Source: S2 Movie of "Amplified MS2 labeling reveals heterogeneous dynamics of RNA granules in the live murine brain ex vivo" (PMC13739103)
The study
The authors tag the MS2 capsid protein (MCP) with four tandem superfolder GFPs to brighten the signal from single mRNAs, and use it to image RNA granules in fresh, live mouse brain slices. The mice are Actb-MBS knock-ins: both Actb (beta-actin) alleles carry 24 MS2 binding sites in the 3' UTR, which MCP binds.

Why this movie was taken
To record Actb RNA granules in one neuron type. It shows the hippocampus of an Actb-MBS/MBS;Grik4-Cre mouse in an acute slice, after AAV injection of the reporter (from the text, presumably the Cre-dependent version with a nuclear localization signal, so that only Cre-positive cells are labelled). No drug is mentioned. Single grey channel, two-photon microscopy: bright spots are read as Actb RNA granules; free reporter can add diffuse signal. A single 2D plane in 3D tissue, so spots can enter or leave focus. 120 frames over 162 s, about 1.35 s apart; playback 30x. No scale bar or clock in the frames.

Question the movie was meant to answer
Where are the Actb RNA granules in these cells, and do they move, and if so how?

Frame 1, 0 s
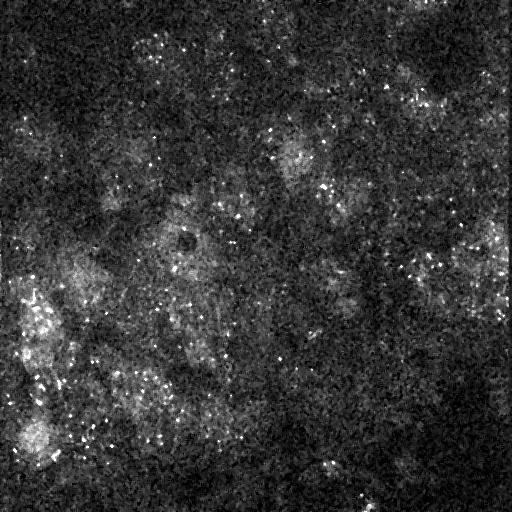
The labelled cells are hippocampal neurons, probably CA3 pyramidal cells, where Grik4-Cre is known to be most active. Every Actb transcript they make carries 24 MS2 hairpins, which bind tandem-sfGFP MCP and gather enough fluorophore on one RNA to stand out as a spot. In other work on neurons, Actb mRNA is packaged with proteins such as ZBP1, kept largely untranslated, and carried along microtubules by kinesin and dynein, with pauses and reversals, so that actin can be made locally in dendrites and at synapses. The nuclear localization signal presumably draws unbound reporter into nuclei, keeping the cytoplasm dark. The movie asks where granules sit in intact tissue and whether they stay put, jiggle or travel.

At the start, granules are unevenly distributed. They crowd within and around several cell bodies, most densely in an elongated soma at the left edge, while isolated granules lie between somata, probably in neurites that are too dim to trace. A short file of granules below that soma may mark a proximal process. Nearby, a smooth, rounded glow with spots mainly around it fits a nucleus holding free reporter. Brightness differences between spots could reflect RNA number or focus, and one frame cannot reveal motion.

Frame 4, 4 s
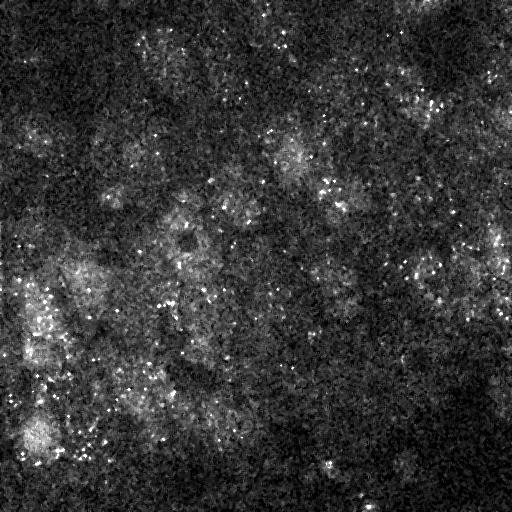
Actb granules show two kinds of behaviour from the start, depending on where they sit. Within 4 s the spots in the dense elongated soma are rearranged so much that most cannot be matched from one sample to the next, yet the cluster keeps its place. Whole-slice drift cannot explain this, because the diffuse somatic and nuclear glows stay put. The likeliest process is diffusion of RNA-protein particles through crowded cytoplasm, probably mixed with brief motor-driven moves; particles crossing the focal plane would add to the turnover.

In the neuropil to the right of mid-field, by contrast, about a dozen bright granules hold their positions, and most spots there are found again in place one sample later. A close pair between the left-hand somata also keeps its position and spacing, as do at least two granules in the file below the elongated soma, while others around them change. These are perhaps tethered to cytoskeleton or confined in thin processes; in dissociated hippocampal neurons most dendritic Actb granules are stationary within a one-minute recording (PMC10946522).

No granule makes a clear sustained run. Spots around the rounded glow change but stay mostly at its edge, which supports its being a nucleus, with granules in the surrounding cytoplasm.

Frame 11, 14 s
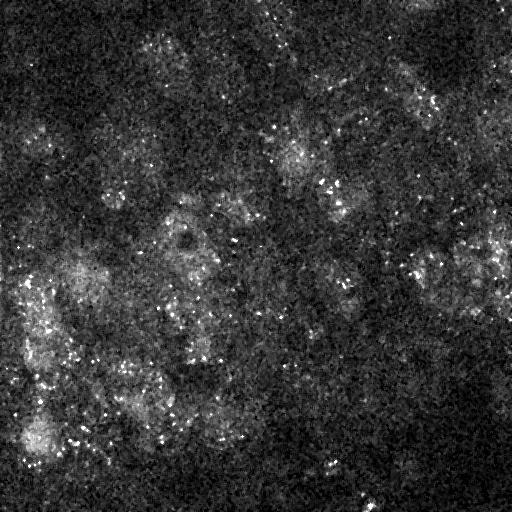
Over these ten seconds the Actb granules keep reshuffling, but the population stays where it was. In the elongated soma and the field beside the rounded nucleus, granules take new positions at nearly every sample, yet neither cluster spreads or empties. This points to particles exploring a limited volume of cytoplasm, probably by hindered diffusion with brief motor-driven steps. Granules leaving and entering the plane could also replace one another.

Beside the mid-field soma, a compact group of bright granules shows the same confinement: it lines up briefly as a short string at 12 s, then separates into distinct spots by 14 s, perhaps inside a proximal dendrite. The close pair between the left-hand somata remains almost fixed, which strengthens the case for a tethered or confined subset.

In a right-hand cell, granules ring a dim centre, consistent with cytoplasm around a nucleus that holds little reporter. No granule can be followed on a sustained directed run, though at this sampling fast runs could be missed.

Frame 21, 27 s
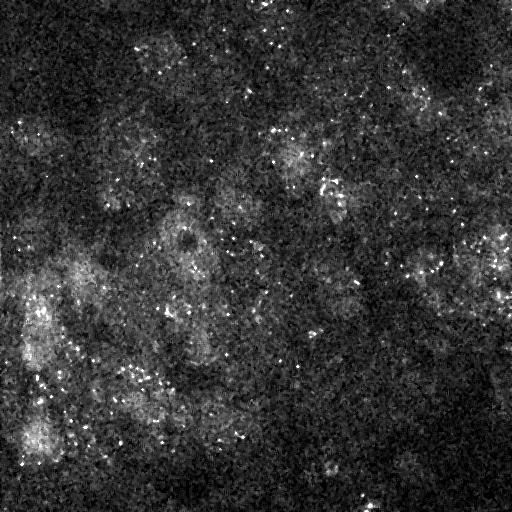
Actb granules still show two kinds of behaviour. Around the somata most keep exchanging positions inside fixed neighbourhoods: a string beside the rounded nucleus at 14 s has broken into a loose scatter by 16 s, and the compact mid-field group passes from lines to a hooked arc within nearly the same outline. This fits hindered diffusion in small pockets of cytoplasm, although focal exchange cannot be excluded.

Against this turnover, granules stay near one place in the file below the elongated soma, as do small groups in the neuropil below mid-field and at the lower edge. Right of the compact group about fourteen neuropil granules hold, and roughly three quarters of the spots there are found again in place at the next sample, against about a quarter in the elongated soma. The close pair between the left-hand somata also persists in nearly every sample. These granules are probably anchored or held in narrow processes.

The central cell keeps a sharp dark hole in its diffuse glow, about a quarter to a third of the glow's width, possibly a nucleolus excluding nuclear reporter. No sustained directed run is traceable.

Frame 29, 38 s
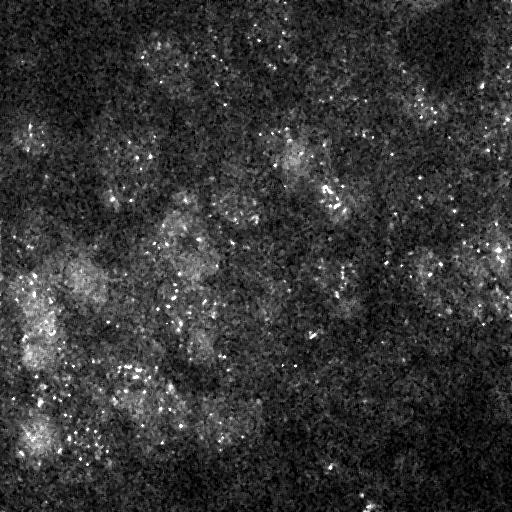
Where a granule sits predicts how freely it moves. Around the somata, Actb granules keep reshuffling: in the elongated soma they are concentrated near its upper part at 27 s, then appear along its length and beyond its upper end, and the group below the central cell briefly forms a loose file at 37 s. By contrast, about fifteen granules in the neuropil to the right of the compact mid-field group lie in nearly the same places at 27 and 38 s, as does the small group below mid-field. From one sample to the next about two thirds of neuropil spots are found in place, against about a third in the elongated soma. Granules in thin neurites are probably docked on cytoskeleton or hemmed in by the narrow process, whereas roomy somatic cytoplasm allows hindered diffusion.

In the lower-left cell, granules repeatedly cap one edge of a diffuse glow, consistent with perinuclear cytoplasm.

The central cell's dark hole persists throughout, still less than half as bright as the glow around it until about 36 s. By 38 s a granule at its rim makes it look smaller in single samples, but the structure does not dissolve, as expected of a nucleolus. No sustained directed run can be traced.

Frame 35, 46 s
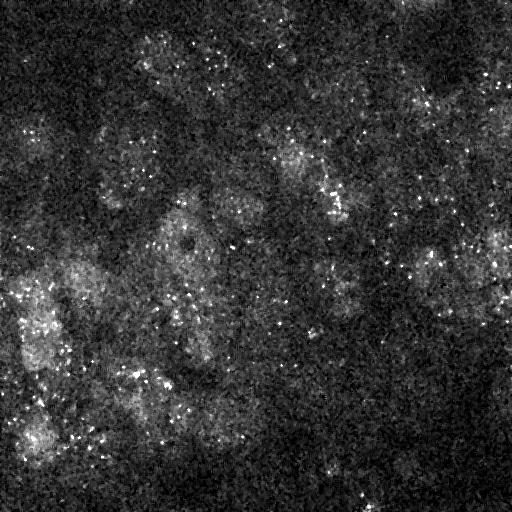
Actb granules continue to reshuffle within fixed territories, and the central cell helps separate their motion from focus. Its dark hole stays visible from 38 to 46 s, only slightly shallower than before; this supports a nucleolus with nuclear reporter around it, and it means the plane moves little over these seconds. Nearly all the isolated neuropil granules right of the compact mid-field group, and a close pair below mid-field, lie in the same places at 38 and 46 s. The turnover around the somata is thus mostly local, probably hindered diffusion through cytoplasm, with the neuropil granules docked or confined.

The compact group shifts into a narrow, string-like arrangement, as it has before, around one bright granule that keeps its place. In the elongated soma, the lower end stays a smooth glow with few granules inside, while several gather along its flank from 44 s. A thin dark seam has divided this end from the rest since the first seconds. It may be the nucleus, with granules in the cytoplasm above and beside it, or a second cell pressed against the first. No sustained directed run is traceable.

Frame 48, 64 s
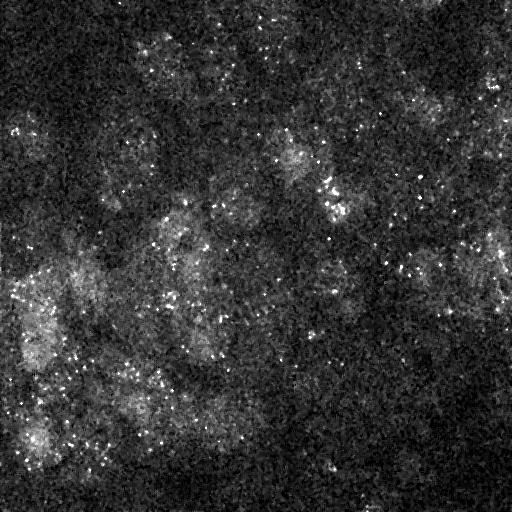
Most docked Actb granules in the neuropil outlast another 18 s. Right of the compact mid-field group about a dozen hold their places from 46 to 64 s, as does the pair below mid-field. One or two neighbours fade, but they dim in place over many samples and do not step away, as expected if the focal plane slips off them; the link between location and mobility therefore stands. The persistent ones are probably anchored or confined by thin processes.

Around the somata, granules keep reshuffling. In the lower-left cell, bright patches resolve into separate spots that arc around the diffuse glow by 54 s, supporting perinuclear cytoplasm around a nucleus. The number of bright granules inside the elongated soma varies from sample to sample without a trend, so there is no sign of RNA loss or export.

The central cell's dark hole grows shallower by 64 s, the lower-edge spots are dimmer than at the start, and the rounded lower-left nucleus is also dimmer while the empty background is unchanged. A slow axial drift of the slice explains all three better than bleaching or a change in the cells. No sustained directed run is traceable.

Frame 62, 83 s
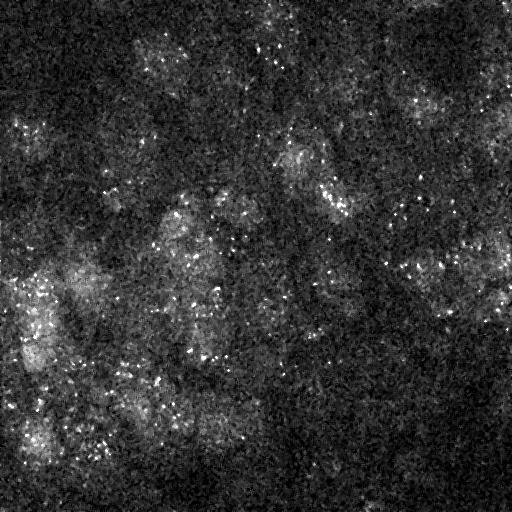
Actb granules keep both behaviours. Right of the compact mid-field group, about fifteen neuropil granules occupy nearly the same places at 64 and 83 s, as does the pair below mid-field. Freely diffusing particles should have wandered off, so these are probably docked on cytoskeleton or confined in narrow processes. A few positions are newly filled as others fade in place, so the set in view is turning over by focus. The compact group instead rearranges for the most part, ending as a slanting file within its old territory, probably a proximal dendrite or a small pocket of soma.

In the elongated soma, granules continue to mix in its middle and upper parts at a steady density. Its lower end remains mostly smooth, still fitting a nucleus or an abutting cell.

The central cell's dark hole fades further, from roughly 60 to 80 percent of the brightness of the surrounding glow, and the lower-edge spots keep dimming. The upper end of the same cell brightens meanwhile. One slow focal drift, carrying the plane out of some structures and into others, explains these changes together. No sustained directed run is traceable.

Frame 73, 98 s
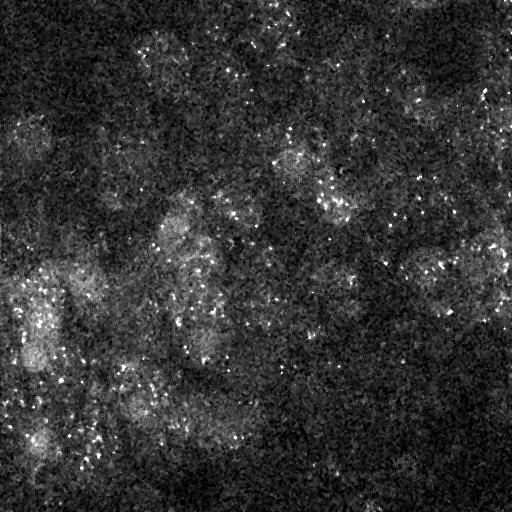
The docked subset of Actb granules persists while the somatic population keeps mixing. Right of the compact mid-field group, about fifteen neuropil granules lie in nearly the same places at 83 and 98 s, although some neighbours fade. Several spots at the edges of the right-hand cells also hold, so anchoring is not limited to isolated neuropil granules; some may lie in processes running past these somata. Below mid-field, one of the pair stays bright and its partner is weakening, most likely through focus.

In the elongated soma, granules crowd the middle, but the lower end stays smooth and by 90 to 95 s shows a sharp, rounded border below the thin dark seam. This fits a nucleus holding free reporter, though an abutting second cell is at least as possible.

The lower-left glow is now clearly dimmer than at the start, yet the spots over it are no fewer, and two of them stay fixed. The focal plane is probably leaving this nucleus for the cytoplasm over it. The scatter beside it passes from a slanting file at 90 s to a ragged column at 98 s, as local diffusion and focal exchange would produce; no granule can be followed from one to the other, and no sustained run is traceable.

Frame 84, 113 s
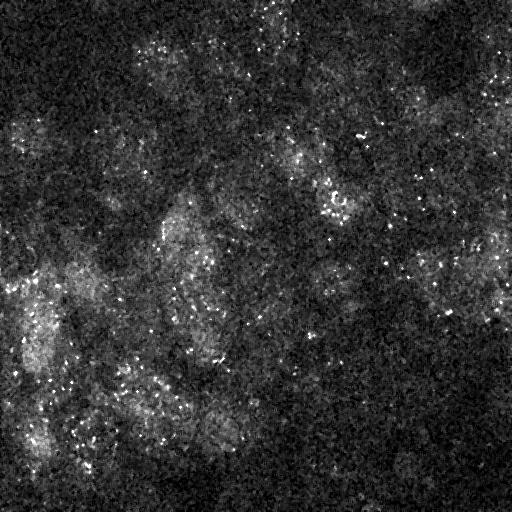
The anchored Actb granules hold their places again while the somatic ones keep mixing. Right of the compact mid-field group, about fourteen neuropil granules sit in nearly the same positions at 98 and 113 s, as do a bright spot on the lower edge of a right-hand cell and one member of the pair below mid-field. Docking or confinement in thin processes remains the likeliest reason. The compact group meanwhile reshapes into a small hook around a dark centre without leaving its territory; it now shows about twice as many granules as at the start, probably because the drifting plane cuts a richer part of the cell.

In the elongated soma, bright granules line the upper left shoulder from about 106 s, in cytoplasm or perhaps a neighbouring process. The smooth lower end is hard to tell from the rest in single samples after 103 s, but the dark seam is still there when neighbouring samples are combined. It is therefore a lasting boundary, of a nucleus or between two cells.

Beside the lower-left glow, the scatter takes a new arrangement at nearly every sample. It looks like a loose ring by 113 s, but such patterns do not last and give no firm evidence of a nucleus. No sustained directed run is traceable.

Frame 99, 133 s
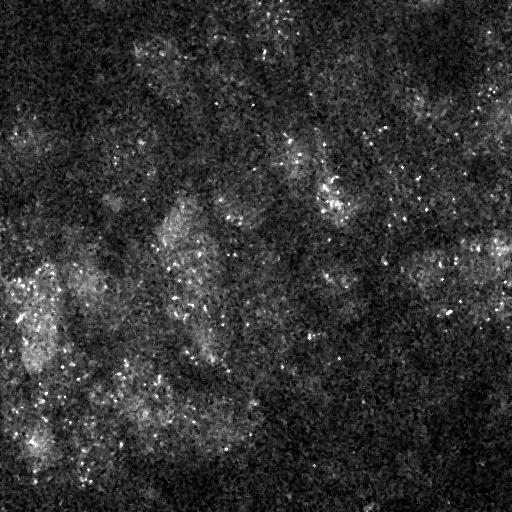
Actb granules continue to split into a mixing somatic population and a stationary set. Right of the compact mid-field group, about a dozen neuropil granules lie in nearly the same places at 113 and 133 s, as do the spot on the lower edge of a right-hand cell and one below mid-field. Several have been there since the first samples, so docking or confinement lasts more than two minutes for these. The compact group loses its hook and becomes an irregular cluster in the same territory.

In the elongated soma, the rounded lower end again stands apart clearly at 127 and 131 s, with few granules inside. Two granules just above the seam and one at its left end now keep their places from sample to sample, so a stationary minority exists inside somata too, probably bound to a large structure or the cell cortex.

The scatter beside the lower-left glow keeps changing shape. The central cell's dark hole is now only a faint dip, as slow focal drift continues, while the upper end of that cell keeps brightening. No sustained directed run is traceable.

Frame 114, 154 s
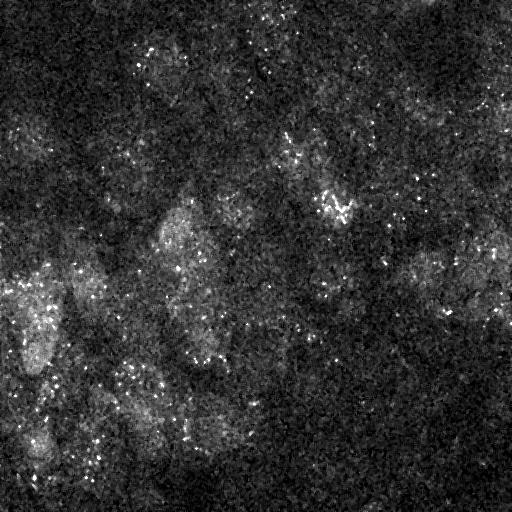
Actb granules keep mixing within somatic cytoplasm while the stationary set outlasts another 20 s. Right of the compact mid-field group, about ten neuropil granules lie in nearly the same places at 133 and 154 s, as does the spot on the lower edge of a right-hand cell. Docking or confinement still explains them best, since freely diffusing particles would probably have wandered off. Others that were stable for over a minute have now faded where they stood, which points to the drifting plane and not to release.

The compact group instead empties its upper part by 147 s and packs into a branching, angular string lower in its territory around 152 to 154 s. A chance alignment of many mobile particles in a small volume is enough to explain this.

In the elongated soma, granules fill the middle from 144 s, the same few staying fixed just above the seam, but few enter the smooth lower end, again supporting a separate compartment there. Below it, granules line up at 136 s where the first file lay, and one of them holds its place, perhaps in a proximal process. Others trace the central cell's lower border by 154 s, as expected of thin peripheral cytoplasm, though focus may contribute. No sustained directed run is traceable.

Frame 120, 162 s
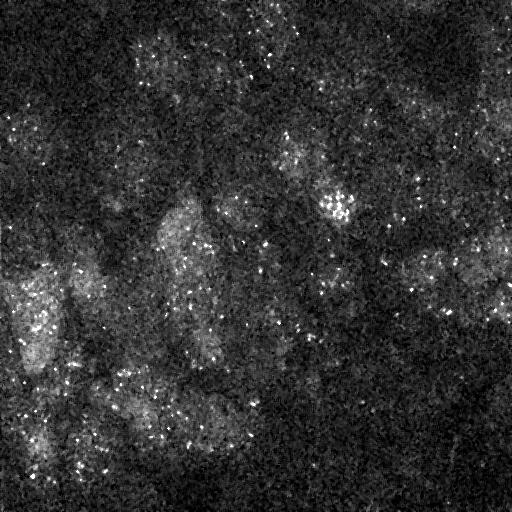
Most somatic Actb granules end the movie still mixing inside their cells, while a minority hold still. Right of the compact mid-field group, about nine neuropil granules stay in place from 154 to 162 s, five or six of which have been there for nearly the whole movie, as do the spot on the lower edge of a right-hand cell and one below mid-field. Docking or confinement remains likeliest, though stationary autofluorescent lysosomes cannot be excluded.

The compact group loses its branching string by 155 s and ends as a rounded cluster of separate granules, with more in view than at any earlier time. Because the group has filled steadily while the central cell's nucleolus-like hole and the lower-left nucleus have faded, the plane has probably moved into a granule-rich part of this cell. The line along the central cell's lower border is short-lived.

In the elongated soma, the middle stays populated and the lower end stays mostly smooth below its seam, as expected of a nucleus or a second cell. No sustained run is traceable, so local, hindered motion and long rests dominate here; faster transport could escape sampling every 1.35 s in one plane.

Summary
Hippocampal neurons, probably CA3 pyramidal cells, make Actb mRNA whose hairpins collect tandem-sfGFP MCP, so RNA granules stand out as spots. From 0 s granules crowd in and around somata, with others scattered through the neuropil. Somatic granules rearrange at nearly every sample to 162 s without their territories dispersing, as expected of hindered diffusion in crowded cytoplasm: in the elongated soma only about a quarter of spots are found in the same place one sample later. In the neuropil right of the compact mid-field group about 70 percent are, and nine to fifteen granules hold position in each interval, five or six of them for nearly the whole movie. These are probably docked or confined in thin processes; a few somatic granules are also fixed. Superimposed on this is a slow focal drift. The central cell's nucleolus-like hole is sharp until about 36 s, then fades steadily to a faint dip; the lower-left nucleus dims while the background is unchanged; the compact group fills from about four granules in view to about eleven.

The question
The movie answers partly. Location is fairly clear: granules concentrate in perinuclear and somatic cytoplasm, with isolated ones between somata, probably in neurites, although no process is outlined. They do move: rapid local reshuffling in somata is plain from the first samples, while most neuropil granules stay fixed. This fits earlier work on dissociated hippocampal neurons, where 82 to 88 percent of dendritic Actb granules were stationary within a one-minute recording (PMC10946522). How the mobile ones move is less certain. Most cannot be linked between samples, so diffusion was inferred from turnover and not measured. No granule could be followed on a straight path for more than about 8 s, and shorter straight sequences were little above chance. In cultured dendrites runs average 1.25 µm/s (PMC5783941), which would carry a granule well over a micrometre between samples, so brief motor-driven transport is not excluded.

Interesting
1. Mobility depends on place: neuropil granules rest, somatic granules mix. Thin processes and docking sites such as synapses could hold them. I am confident of the difference, but unsure that every fixed spot is RNA, since autofluorescent lysosomes could look alike. Imaging slices whose Actb lacks hairpins, adding a synaptic marker, and disrupting actin or microtubules would test this.

2. Several fixed spots fade in place while new ones appear in place over tens of seconds. Slow axial drift is likelier than undocking and docking, because nuclear landmarks change in step. Fast z-stacks with a cytoplasmic fill would separate these, and would show whether the compact group really gains granules.

3. A thin dark seam divides the smooth, granule-poor lower end of the elongated soma from its granule-rich part from start to finish. It may bound a nucleus holding free reporter, or separate two abutting cells. Confidence is low; a nuclear marker and a membrane label in the same cells would decide.

